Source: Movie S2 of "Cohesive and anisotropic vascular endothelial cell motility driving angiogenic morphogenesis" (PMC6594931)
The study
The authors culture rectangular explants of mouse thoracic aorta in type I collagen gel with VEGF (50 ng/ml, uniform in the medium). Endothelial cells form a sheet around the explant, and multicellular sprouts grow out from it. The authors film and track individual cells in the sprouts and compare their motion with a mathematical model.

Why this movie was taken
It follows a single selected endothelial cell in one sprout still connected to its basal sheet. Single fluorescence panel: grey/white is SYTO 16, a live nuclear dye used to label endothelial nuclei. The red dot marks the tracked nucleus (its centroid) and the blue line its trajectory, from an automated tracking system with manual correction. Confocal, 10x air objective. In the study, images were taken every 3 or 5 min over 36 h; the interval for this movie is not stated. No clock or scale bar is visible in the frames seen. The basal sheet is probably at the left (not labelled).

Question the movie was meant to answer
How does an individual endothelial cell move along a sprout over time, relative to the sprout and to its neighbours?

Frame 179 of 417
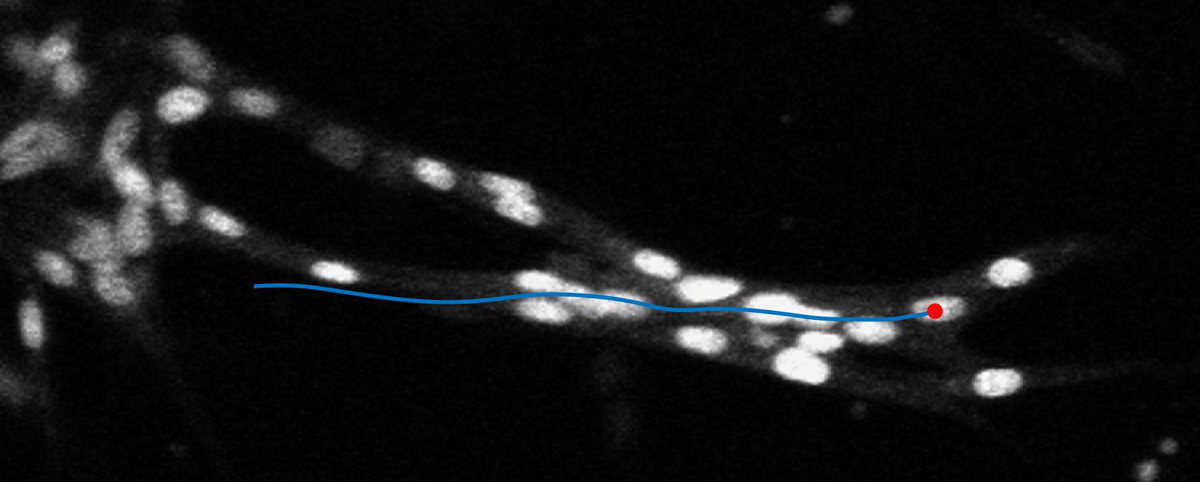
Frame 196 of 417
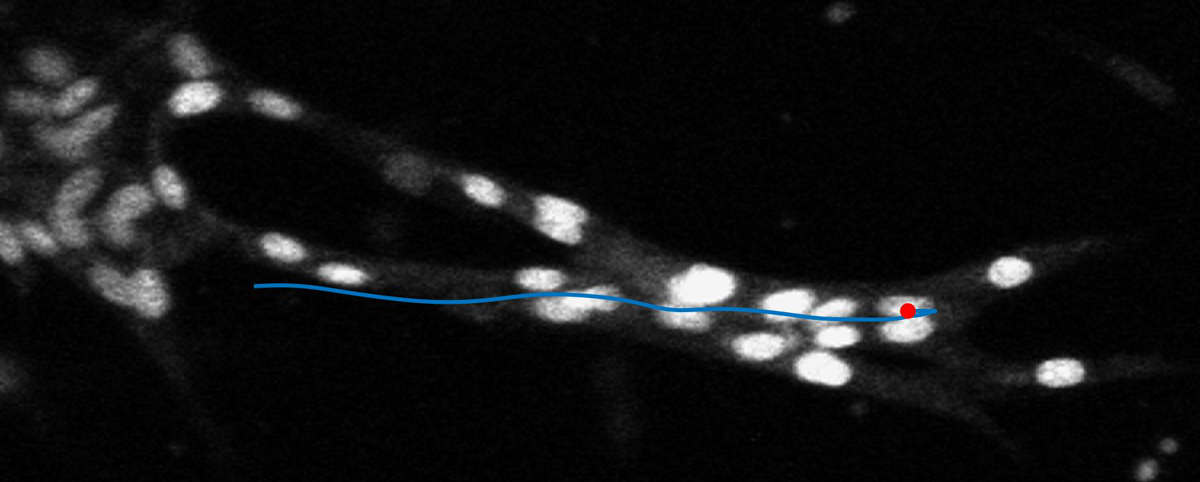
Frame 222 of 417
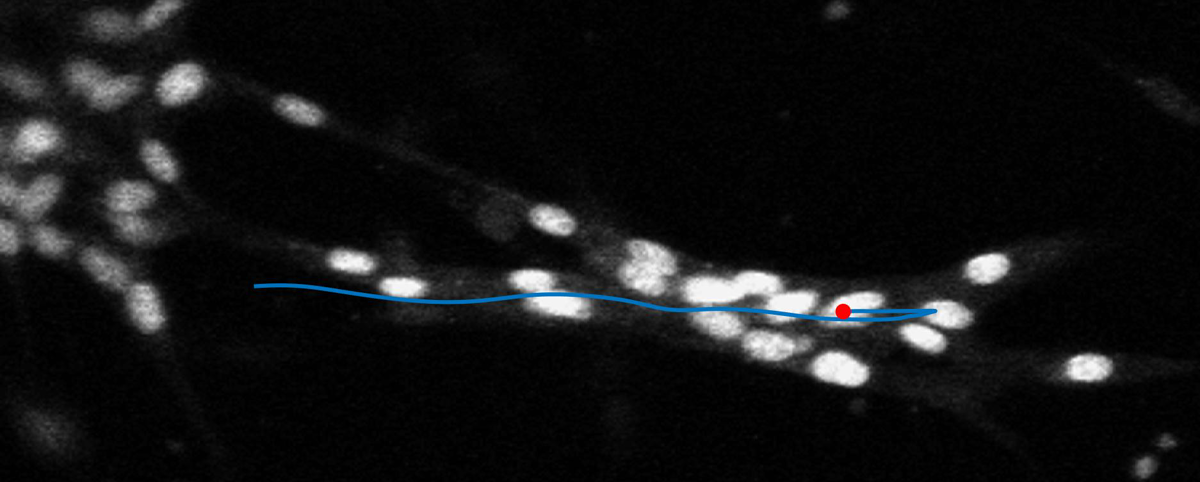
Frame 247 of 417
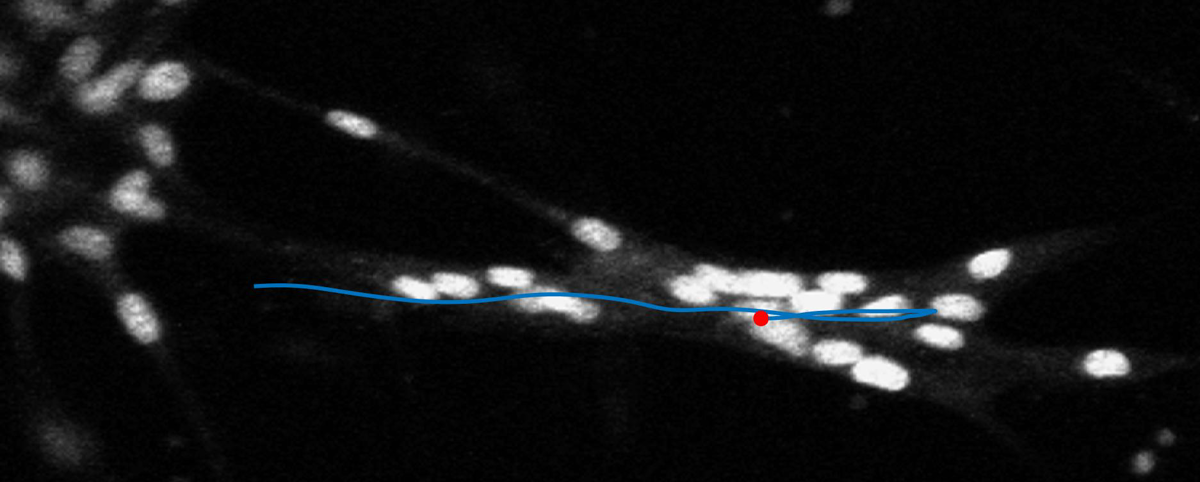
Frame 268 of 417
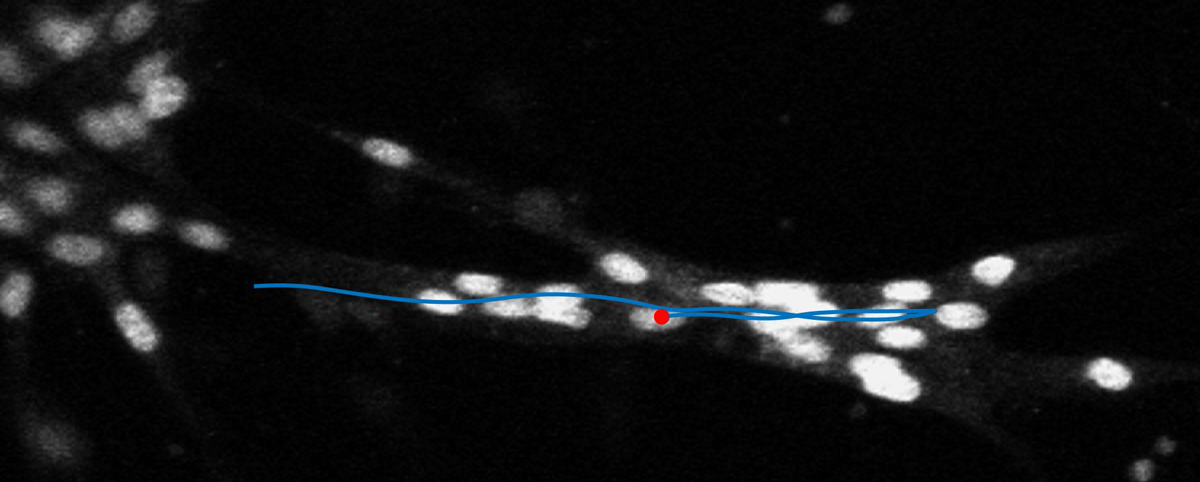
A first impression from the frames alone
A leader of one sprout probably becomes the leader of another. The second sprout's leading nucleus enters the main cord, runs along its upper edge, reaches the stalled main leader around frames 298-311, and is probably the nucleus ahead when the pair separates by frames 345-376. The main tip nucleus then lies slightly further out than during the long stall. A joining sprout may thus donate a motile cell that refreshes a stalled tip, so leading could be a retained state of the cell rather than only a property of position. Identity is uncertain at two overlaps, about frames 191-203 and 298-324, the second including the probable filming gap.

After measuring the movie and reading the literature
Joining sprout's lead cell takes another sprout's tip
In one filmed case, two blood-vessel sprouts merged and the nucleus that had led the smaller one moved along the larger one and past the lead nucleus of one of its two tips, but the tip did not grow further out, so this may be ordinary swapping of cell positions.

The tests that would show a retained leader state, namely a tip marker, a membrane label and repeated mergers, cannot be run on this film, and the one prediction of a "refreshed" tip that could be measured failed. What follows rests on one cell in one branch.

A small sprout runs into a larger endothelial cord with two tips. The nucleus leading the small sprout can be followed from frame 60 to 180. It then meets a much larger cord nucleus, and during contact a bump slides over the top from left to right. Sizes show which came out ahead: about 980 against 1,520 square pixels before, about 1,010 in front against 1,700 behind afterwards. A third crowding near frames 232-246 is also resolvable by eye. At the upper tip the newcomer lies below the old leader. The pair shifts by at most 4 pixels across the recording break at 323/324, and the lower nucleus moves in front at about 334-345. At the break the two nuclei are too similar to tell apart by shape, so identity there rests on position; shapes well before and well after agree. The authors' tracking of the same branch, Movie S1, gives the same path up to the pairing.

A refreshed tip should move out. The front nucleus does sit 20-30 pixels further out, but the process ahead of it stays within its earlier range once brightness is scaled. In Fig 2b the track that best fits this cell passes the stalled one near 25 h and settles back at about that cell's earlier maximum (match inferred).

Speed does not single the newcomer out clearly. At 2.2-2.8 pixels per frame it resembles the old leader while advancing, and is slower than the U-turn cell. Yet it moved while the tip was stalled and, by the paper's account, most cells were slow. At least one other plotted track rose as fast then, but I did not measure its neighbours.

The paper reports overtaking and repeated tip replacement in this branch and suggests that a follower approaching a tip cell takes over. A modelling paper shows tip cells competing after two sprouts fuse, and treats overtaking as a possible side effect of sprouting. What is left as new is the remark that this overtaker had led a joining sprout; I did not find it stated in what I read, which leaves out the end of the text and several figures. The cell spent about 150 frames not leading, and with a nuclear dye the last step could be nuclei sliding past each other. Ordinary mixing is the best account; a retained bias to lead is not excluded.

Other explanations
(a) Retained leader state: for, the former leader reaches the front of a second tip and moves while that tip is stalled; against, about 150 frames not leading, speed not outside the branch's range, n=1, no marker. 0.12, not excluded.
(b) The new cell refreshes a stalled tip: for, the front nucleus lies 20-30 px further out; against, the process edge stays within its earlier range, and the Fig 2b track I match to it peaks near 245 um then falls to about 236, the old leader's own maximum (match inferred). 0.05.
(c) Identity swap, original leader stays in front: against, size order at overlap 1, lobes, authors' tracks, shape before and after; for, the tip nuclei are nearly identical at 323-330 and the splice hides an unknown interval. 0.07.
(d) The splice creates the exchange: against, the pair moves at most 4 px across it and swaps later, at 334-345. Under 0.03.
(e) Nuclei slide past each other while the cell holding the tip process is unchanged: not testable with a nuclear dye; the unchanged process fits it. About 0.2 for the final step; compatible with the best explanation or with (a).

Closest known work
PMC6594931 (source, opened in part) is nearest: tip overtaking, U-turns and tip replacement in this same branch, with this cell's path drawn. Left as new: only the remark that this overtaker had led a merging sprout. PMC4654812 (Boas and Merks 2015, opened at keyword passages): cites observed overtaking about every 3.7 h (Jakobsson) and 6-15 h (Arima); overtaking as a side effect of sprouting in simulations; tip cells of two fusing sprouts compete for tip phenotype. Differs: simulation, not a tracked cell leading first one sprout and then another. PMC4961802 and PMC2762315: search abstracts only, not opened. Arima 2011 not found by search.

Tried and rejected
Fixed-threshold linking failed in the crowd, so overlaps were read by eye with size and shape checks; a two-ellipse fit was written but not run. Tip refreshment was tested by the edge of the distal haze and not supported; the unscaled edge falls after the splice (threshold 3: 1143-1153 at 300-318, 1116-1129 at 328-412), but the signal is also dimmer then, so only the scaled edge is used. Identity swap was tested and found unlikely.

